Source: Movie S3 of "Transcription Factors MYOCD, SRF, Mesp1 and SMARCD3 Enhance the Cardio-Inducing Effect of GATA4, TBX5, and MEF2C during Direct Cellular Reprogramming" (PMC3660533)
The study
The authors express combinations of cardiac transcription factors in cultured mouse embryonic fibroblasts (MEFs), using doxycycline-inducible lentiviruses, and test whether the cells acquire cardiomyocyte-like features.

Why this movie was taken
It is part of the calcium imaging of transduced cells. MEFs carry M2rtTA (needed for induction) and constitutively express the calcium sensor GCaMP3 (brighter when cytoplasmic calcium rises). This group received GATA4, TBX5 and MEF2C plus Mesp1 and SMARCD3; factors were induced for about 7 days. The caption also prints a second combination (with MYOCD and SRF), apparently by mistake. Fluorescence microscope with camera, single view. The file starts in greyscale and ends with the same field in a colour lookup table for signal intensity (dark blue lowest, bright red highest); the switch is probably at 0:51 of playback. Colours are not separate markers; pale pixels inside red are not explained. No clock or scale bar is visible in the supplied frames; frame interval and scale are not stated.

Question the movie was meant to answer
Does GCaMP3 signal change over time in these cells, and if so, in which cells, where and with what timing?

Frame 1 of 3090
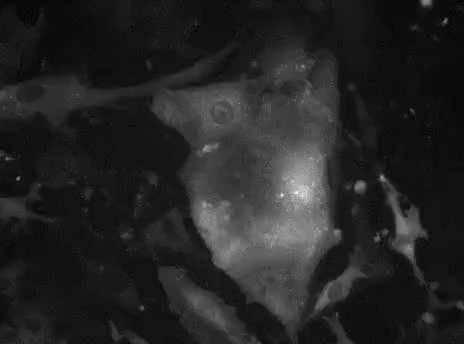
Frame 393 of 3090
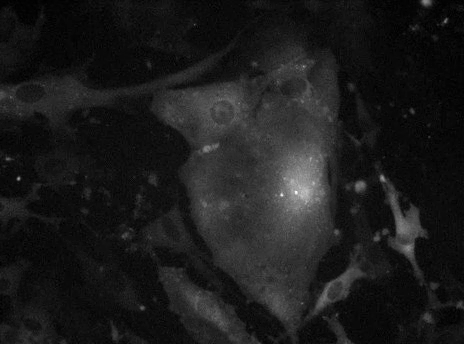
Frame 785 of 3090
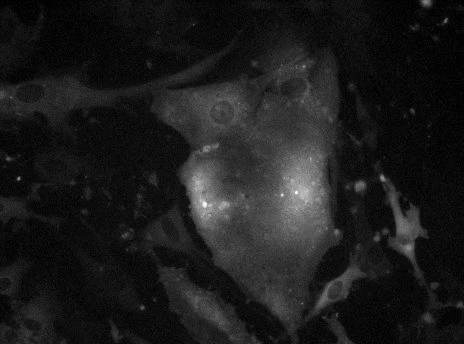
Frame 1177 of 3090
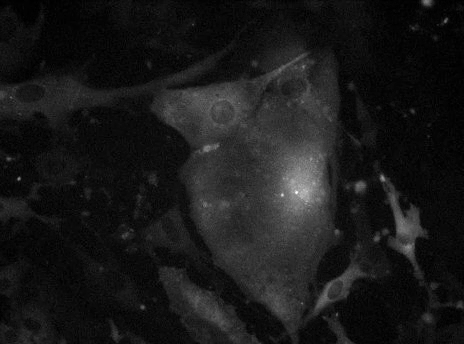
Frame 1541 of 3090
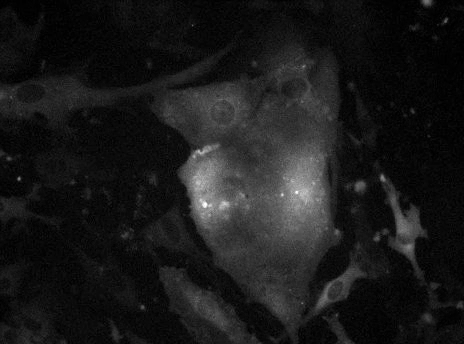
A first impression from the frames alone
Every resolved wave in the sheet and corner cell starts at a pointed edge or extremity, never in the cell middle. Seen: tip waves begin at the narrow lower tip (530, 1235). Lobe waves begin at a small border patch (883) and at the arm's tip (map 1588 and 2470). The corner cell begins at its far end (map 1588, 2470). All then run inward, and no wave starts in the bright core, the centre or beside a nucleus. Known: thin ends have a high surface-to-volume ratio, so entry through the membrane or local IP3 production raises calcium more easily there, and stretch-sensitive entry and adhesion signalling can also act at edges. Inference: geometry or edge-localised entry, rather than an ER or nuclear pacemaker, may set where these partly reprogrammed cells fire.

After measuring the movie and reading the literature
Slow calcium waves start at cell margins, not centres
In one field of very large, partly reprogrammed mouse fibroblasts, none of eight recorded slow calcium waves began in the middle of the cytoplasm, but only four had their start recorded inside the picture, just one of those clearly at a pointed end, and the cause was not tested.

What cannot be tested comes first. This file has no drug, calcium-free, adhesion, ER or membrane-marker data, so it cannot say why waves start where they do, or whether the sheet is one cell. The claim that pointed geometry or edge entry sets the origin is untested, and several measurements go against it.

What is seen is a large pale sheet, with a corner cell at its upper left, crossed by slow calcium waves. The grey half holds about 106 camera frames and the colour half appears to replay them. There are eight firings: four sites, two rounds. None of eight starts in the core or mid-sheet, which rise only when a front arrives. Only four of eight onsets are recorded inside the picture: border patch round two, arm rounds one and two, corner cell round two. All four are at a margin; one of four, the corner cell, is clearly at a pointed end.

Against the claim: in both rounds the lower tip is cut by the image edge and the last pixel row rises first, so that wave enters the picture and its origin is unseen. The border patch is broad, lies on a cell-cell border and abuts an oval nucleus. The arm rises almost at once along its length, so a start at its tip is unresolved. In round two the arm fires just as the border front reaches it, so it may not be independent. Nearly half the active area lies within 20 pixels of its edge, so marginal sites are weak evidence.

In S4, one oval cell is led by its blunt right end in 22 of 24 peaks, which supports a fixed marginal site but not pointedness. In S2 the broad cell has no resolved origin, and the spindle region runs in opposite directions in its two events.

My best account, at about 55%, is store-release waves from a few fixed peripheral sites, plus one wave imported from outside the field. Handover from a neighbour is the main rival.

Figure 6F of the paper pictures this sequence, 6K plots its slowness, and the text attributes cycling to internal stores; I found no remark on origins. The 6F time labels disagree with 6K by four- to five-fold. Edge-located or fixed wave origins are already described in endothelial cells. What remains new is only the cell type, in one field.

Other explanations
1. Handover from neighbours at contacts (gap junction or released messenger), ~30%. For: the tip wave enters from outside the frame in 2 of 2 rounds; the border patch is on a cell-cell border. Against: no visible neighbour region sampled rises first at border, arm or corner. Carbenoxolone was tested in the paper on membrane potential only.
2. Surface-to-volume or curvature sets the origin (first reader), ~10%. For: tip and far corner are narrow. Against: border patch broad (2 of 2 rounds), arm tip not resolved as earliest, S4 starts at a blunt end in 22 of 24 peaks; many other margins never start a wave.
3. The tip wave triggers the upper lobe, under 5%. For: in round 2 the patch fires soon after the left front arrives (t50 ~799 to 829, patch ~849-859). Against: path points near (140-145, 232-240) rise at ~889, after the patch; the tip-to-lobe lag differs (about 250, extrapolated, versus 350 frames; inferred).
4. Optical bias, under 5%: a weak start under the bright thick core could be missed; it cannot make the travelling order in checks.

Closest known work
Nearest opened: PMC10463847 (opened in part). In migrating endothelial cells the calcium signal is inferred to originate at the trailing edge, with Cx43 and caveolin-1 moved to the rear; it cites Isshiki et al. 2002, 'Sites of Ca2+ wave initiation move with caveolae to the trailing edge of migrating cells' (not opened). Same: edge-located start. Differs: endothelium, wounded layer, molecules examined.
PMC6341391 (opened in part): spontaneous endothelial events and waves recur at fixed initiation sites and persist without external calcium. Same: fixed sites. Differs: cell type; no geometry claim in passages read.
PMC11213468 (opened in part): focal TRPV4 calcium entry at caveolin-rich downstream ends of endothelial cells under flow.
PMC7957061 (opened in part): simulation in which surface-to-volume ratio governs spontaneous calcium oscillation in thin astrocyte processes.
Left as new: only the cell type, in one field. One directed search on reprogrammed cardiac fibroblasts returned nothing on wave origins, which does not prove absence.

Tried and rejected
Colour half as extra events: rejected as a replay (three of six matches exact, one near, two ambiguous). Tip as a resolved origin: rejected, the last image row rises first in both rounds. Continuous tip-to-lobe triggering: not supported. Long process at upper left as trigger of the corner cell: its left part is flat and the sampled middle point rises after the corner's far end. Automatic first-area detection for arm and corner was contaminated by the neighbouring lobe front (corner centroid landed at (241,133), away from the far end), so traces were used instead. The 'earliest pixel' of the S2 and S4 lag maps is phase wrapping at the rim and was not used.

